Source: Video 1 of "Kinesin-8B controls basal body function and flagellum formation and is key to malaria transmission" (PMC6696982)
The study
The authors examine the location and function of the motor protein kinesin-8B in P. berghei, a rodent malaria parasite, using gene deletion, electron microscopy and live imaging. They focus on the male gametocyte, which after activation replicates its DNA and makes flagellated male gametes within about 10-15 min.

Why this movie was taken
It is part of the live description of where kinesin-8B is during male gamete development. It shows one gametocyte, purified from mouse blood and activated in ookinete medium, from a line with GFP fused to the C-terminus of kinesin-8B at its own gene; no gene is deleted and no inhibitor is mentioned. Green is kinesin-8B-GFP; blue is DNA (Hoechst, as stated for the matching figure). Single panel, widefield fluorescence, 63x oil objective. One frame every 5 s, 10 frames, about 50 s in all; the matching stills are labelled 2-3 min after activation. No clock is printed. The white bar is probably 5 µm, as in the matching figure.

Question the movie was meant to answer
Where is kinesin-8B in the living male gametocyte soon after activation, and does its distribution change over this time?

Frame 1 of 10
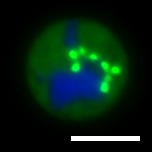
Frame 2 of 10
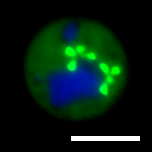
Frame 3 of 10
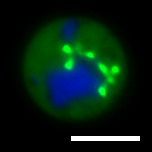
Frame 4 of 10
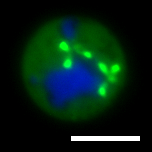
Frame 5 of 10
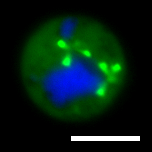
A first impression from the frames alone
One opposed pair of arms in each group lengthens by about 1 µm at a similar pace. Frames, by eye and assuming the bar is 5 µm: the leading-to-third head distance grows from about 1.5 to 2.5 µm, and the outermost-to-DNA-side head distance in the other group from about 1.5 to 2.4 µm. Distances within a group are not affected by cell drift, so this is the cleanest sign of real extension. It was not isolated in the notes, which followed other gaps. Inference: the two groups act as equivalent units extending arms in parallel, by roughly 0.5 µm per arm in 45 s if both arms contribute equally. That would fit synchronous early axoneme growth from two tetrads. Tilting of arms into the focal plane would also lengthen their projection.

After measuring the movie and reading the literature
Kinesin-8B heads spread apart in both groups
In one activated malaria male cell, bright kinesin-8B spots in two star-shaped clusters move apart by about 1 µm in 45 seconds, which fits the known start of flagellum building, but the idea that both clusters extend arms at a matched pace does not hold up.

A malaria male gametocyte builds eight flagella inside its cytoplasm within minutes, from two clusters of four basal bodies. The first reader saw one opposed pair of kinesin-8B heads in each cluster separate by about 1 µm, and read this as two equivalent units extending arms in step.

What could not be tested comes first. There is no 3D data, no basal-body or tubulin marker, and only one cell in this movie. One test went against arm growth: the DNA-side arm of the right cluster, measured to the end of its own tail, stays at 0.83-0.90 µm from frame 6 to 10 while it moves away from the hub.

The separation itself is real in 2 of 2 groups: 1.46 to 2.53 µm and 1.47 to 2.38 µm. The outer edges move too, and the cell outline barely changes. Video 2, a second cell, shows it in both pairs, faster, about 35 and 39 nm/s against 23 and 20.

The matched pace fails. One pair gains steadily; the other gains 30 nm/s and then nearly stops. Detrended lengths do not correlate, nor do step-by-step gains in either movie, though nine steps cannot prove independence. The pairs were also picked by outcome: neither was the widest at frame 1. Equal arms fail as well. With hub placement error included, only 2 of 6 arms lengthen clearly, and one of those is the doubtful DNA-side arm.

Growth remains the likeliest main cause, about 62%. In the left cluster, heads part along a straight line through one junction with shafts appearing behind them, and three heads spread on both image axes, which rigid tilt cannot produce. In Video 2, 4 of 4 arms lengthen, one of them marginally. Against this, arms swinging outward remain possible, the right cluster stretches along one axis only, and splitting of that cluster's base explains its gain about as well. The heads are clipped, so brightness cannot decide.

The source paper already describes foci moving apart and fibres emerging, and prints this movie's frames. Its figure of the same line across stages shows only 8 minutes. The nearest later paper places the basal-body protein SAS4 at the centre of four kinesin-8B foci, then describes splitting into doublets; expansion microscopy shows four growing axonemes at each pole at 1-2 min. Axonemes vary from 3 to 20 µm at 15 min, so matched growth would not be expected. What is left as new is a projected rate from two cells.

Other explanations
1. Basal-body clusters splitting or foci moving apart, as the Video 1 legend words it: about 20% as main cause, and likely for much of B2-B4. For: B4 head-to-tail length stays 0.83-0.90 µm while its distance from the B1/B2 hub rises, and its tail separates from that hub; group centroids part from 2.27 to 3.66 µm. The SAS4 paper describes each tetrad splitting into doublets by 4-5 min. Against: in group A no split of the junction is seen.
2. Arms of fixed length swinging into the focal plane: about 16%. For: A2 and B3 dim or blur; group B stretches on one axis only (1.69, 0.93; 95% of second factor 0.74-1.15). Against: the two-axis stretch in A excludes rigid tilt, though not independent flaring.
3. Whole-cell rotation, swelling or scaling: about 2%. Rigid 3D fit rms 0.073 µm, with free scale 0.043 (more parameters, so weak evidence); cell axes nearly constant.
4. Regulated synchrony between groups: not supported in 2 of 2 movies (correlations -0.20 and 0.19); with n=9 steps each this cannot prove independence.

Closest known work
Nearest: PMC9098390 (opened): SAS4 tetrad at the centre of four kinesin-8B foci, tetrads separate within 3 min, axonemes emerge, then split into doublets. Same geometry and sequence; no arm rate in the passages read. Left as new: only projected rates of pairs in one or two cells.
PMC6696982 (source, opened): same movie, qualitative description.
PMC8789139 (opened): two tetrads, eight growing axonemes at 1-2 min, four at each pole; fixed cells.
PMC8853644 (opened): live P. falciparum, axonemes elongate from two tetrads; tubulin volume rather than arm rate in the passages read.
PMC10719364 (opened): axonemes 3 to 20 µm, highly variable in each cell at 15 min; argues against matched growth, at a later time.
Depoix et al. 2020, cited in PMC9098390, was not found in my searches and not opened.

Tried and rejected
Group brightness as a growth-versus-tilt test: rejected, heads are clipped and sums jump with focus and scaling. Raw length correlation 0.95: rejected as a synchrony test. Rigid 3D fits: weak, many free parameters. Group A hub before frame 4: not resolved. My first reading that B4 grows by about 1 µm as an arm: withdrawn after measuring it to its own tail end.

